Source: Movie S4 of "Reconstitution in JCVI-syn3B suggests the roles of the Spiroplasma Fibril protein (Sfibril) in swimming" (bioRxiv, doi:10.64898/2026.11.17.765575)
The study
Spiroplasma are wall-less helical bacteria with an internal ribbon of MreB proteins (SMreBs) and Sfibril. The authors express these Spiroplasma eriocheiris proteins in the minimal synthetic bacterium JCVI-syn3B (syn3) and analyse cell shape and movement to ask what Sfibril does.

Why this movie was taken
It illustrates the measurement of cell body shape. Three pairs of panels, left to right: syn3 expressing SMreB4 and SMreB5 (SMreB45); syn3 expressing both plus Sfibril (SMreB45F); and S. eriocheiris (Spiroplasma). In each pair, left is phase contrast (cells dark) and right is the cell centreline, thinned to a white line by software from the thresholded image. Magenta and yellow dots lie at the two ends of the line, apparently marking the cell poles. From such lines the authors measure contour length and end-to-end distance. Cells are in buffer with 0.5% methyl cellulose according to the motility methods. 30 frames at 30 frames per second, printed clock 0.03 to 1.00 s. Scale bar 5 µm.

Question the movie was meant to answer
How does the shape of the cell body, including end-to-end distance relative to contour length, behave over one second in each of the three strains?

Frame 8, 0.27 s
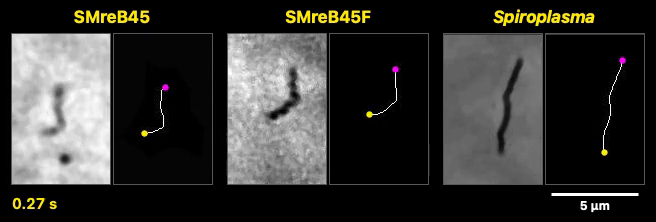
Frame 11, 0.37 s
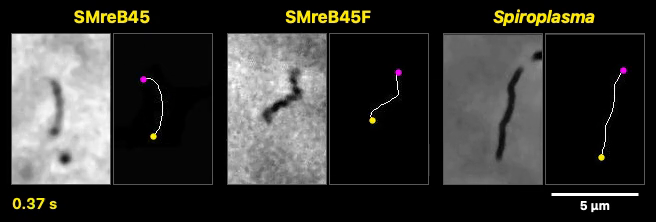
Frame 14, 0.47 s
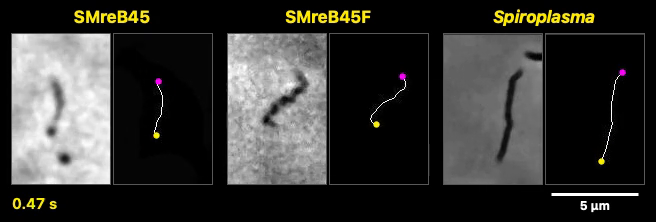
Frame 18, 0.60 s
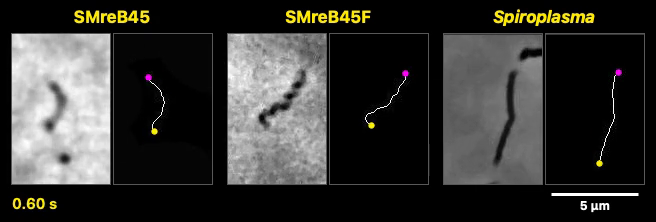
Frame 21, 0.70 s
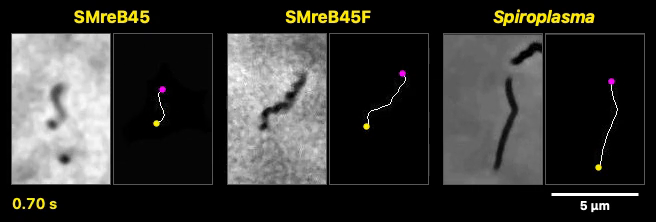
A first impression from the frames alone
The sharp bend stays localised while it travels with Sfibril, but spreads into a smooth arc in place without it. Seen: the SMreB45F elbow stays sharp, about one bead wide, as it moves from mid-body almost to the upper pole. In SMreB45 an equally sharp elbow near the lower end becomes a smooth whole-body arc within one frame, twice (0.27 to 0.30 s and 0.90 to 0.93 s), and does not travel. Inference: Sfibril may keep a bend or handedness boundary narrow enough to propagate as a kink, while an SMreB45 ribbon spreads the curvature and loses it. This would be a role in kink stability, not overall stiffness, and end-to-end/contour ratio would miss it. The SMreB45 change could also be the bent cell rolling out of plane.

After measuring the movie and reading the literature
Travelling bend with Fibril; sharpness role unproven
In this movie a sharp bend runs along the one cell that has the Fibril protein and stays in place in the one cell without it, but five cells in a longer recording gave no sign that Fibril keeps bends sharper, and the difference in travel is already reported in the paper.

Three tests that this claim needs are missing: handedness on each side of the bend, a second focal plane, and a spreading detector that works on the events in this movie. What follows is narrower than the claim.

Spiroplasma swims by sending a kink, the boundary between left- and right-handed helix, along its body. The question was whether Sfibril keeps such a bend sharp while it travels, and whether without it the bend dissolves into an arc.

Seen, in one SMreB45F cell: the elbow moves from 2.33 to 0.65 µm from the upper pole in 0.30 s, with a half-width of 0.10-0.22 µm until the end of the run. A synthetic perfect corner reads 0.195 µm, so it is as sharp as the method can tell. All three linked tracks travel 1.1-2.0 µm. Spiroplasma bends, traced similarly, travel about 3.0 and 2.2 µm.

Seen, in one SMreB45 cell: the one linked elbow track does not travel (0.02 µm or less), and whole-body fits change from corner to arc at two events. But local fits show the elbow losing angle without widening, the first change takes two to three frames, and at the second the traced length rises by 13%, so tilt, focus or tracing may contribute.

Movie S3 gave two traceable SMreB45 and three SMreB45F cells. A sharp elbow was still sharp in the next frame in 59 of 88 SMreB45 cases and 85 of 121 SMreB45F cases, and spread in 5 of 88 and 14 of 121. This does not support the proposal, but the rule missed both events in the main movie, so it does not refute it. Elbows were lost rather more often without Sfibril (24/88 against 22/121), and turning was slightly less concentrated, which leans the other way. By eye, both strains form both corners and arcs.

Travel in S3: median net 0.15 and 0.08 µm without Sfibril, 0.14, 0.32 and 0.40 µm with it; at a stricter threshold 0.26 and 0.33 against 0.32, 0.24 and 0.44 µm. This is a weak trend at best. The firm evidence for longer travel is the paper's own, from 20-40 kink events per strain (Fig. 5B,C). Kinks also travel without fibril in PMC13310577.

Conclusion: the contrast between these two cells is real and is most simply read as an example of the reported difference in kink travel (likelihood 0.7). That Sfibril keeps kinks narrow is unsupported and not excluded; cause is untested.

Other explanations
1. Rolling or tilt shows one 3D bend in another projection (SMreB45). For: 13% rise in traced length at frames 27-28, 1 of 2 events; 30 fps, one focal plane. Against: no length change at frames 8-9, the other event. Likelihood about 0.35 for at least one event; compatible with the best explanation. 
2. First reader's proposal: Sfibril holds the kink narrow, SMreB45 spreads it. For: the one cell per strain here; the slightly higher LOST fraction and lower concentration without Sfibril in S3. Against: spreading 5/88 without and 14/121 with Sfibril (insensitive rule); elbow full width 0.55-0.65 µm in both strains, at the measuring floor, so uninformative below that; by eye a Sfibril cell also forms an arc (cell F4 frame 4) and an SMreB45 cell shows sharp corners at frames 1 and 53 and arcs at 7-9. Not refuted. Likelihood about 0.12. 
3. Tracing or thresholding artefact. Against: bends visible in raw phase images. Likelihood about 0.03 for the bends; higher for exact widths. 
4. Passive Brownian or flow bending in SMreB45 instead of a helicity shift. Not tested: handedness is not readable here. Likelihood about 0.3. 
Rivals 1 and 4 overlap with the best explanation, so the figures do not sum to one.

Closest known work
Nearest: the source preprint (opened): longer kink travel and higher d/l with Sfibril. Same: the travel difference. Left as new: only the untested idea that bend width or spreading differs. 
PMC13310577 (passages read): syn3 with MreB4+MreB5 and no fibril shows kinks travelling along the body, against a reading that they do not travel without Sfibril. 
PMC9710875 (passages read): SMreB pairs reconstitute swimming without fibril; in syn3 with all seven genes, less continuous shifting may relate to less fibril. Same idea on processivity; no bend width. 
PMC9663586 (passages read): Mycoplasma capricolum with S. citri MreBs and fibril; MreB5 alone gives kink propagation; suggests fibril may stiffen cells, left to future tests. 
PMC8432965 (passages read): review; kink travel and a cooperative helicity-switching model. 
PMC13310574 (passages read): review; fibril not essential for swimming, role open. 
PMC7099143 (Nakane 2020, kink translation): not in the open collection.

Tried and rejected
First tracing failed on the faint SMreB45 cell and its values are not used. Spiroplasma traces in checks locked on the panel border and are void; redone in a check. Template matching to see whether the S4 cells also appear in S3 crashed and was not repeated, so overlap of cells between the two movies is not excluded. A check lost parts of some S3 cells; two (F1, S3) were dropped and the other five retraced for all frames. The final S3 traces were not overlaid on the images for every frame. Automatic elbow width at 0.25 µm smoothing is at its own floor (about 0.59 µm), so equal widths are uninformative. The keep/spread rule failed its positive control: it scored 0 of 7 elbow-frames in the main SMreB45 cell as spread, because it looks at one frame step and one peak. A multi-frame version was not run for lack of calls. I had earlier called this rule the stronger test; it is not decisive.

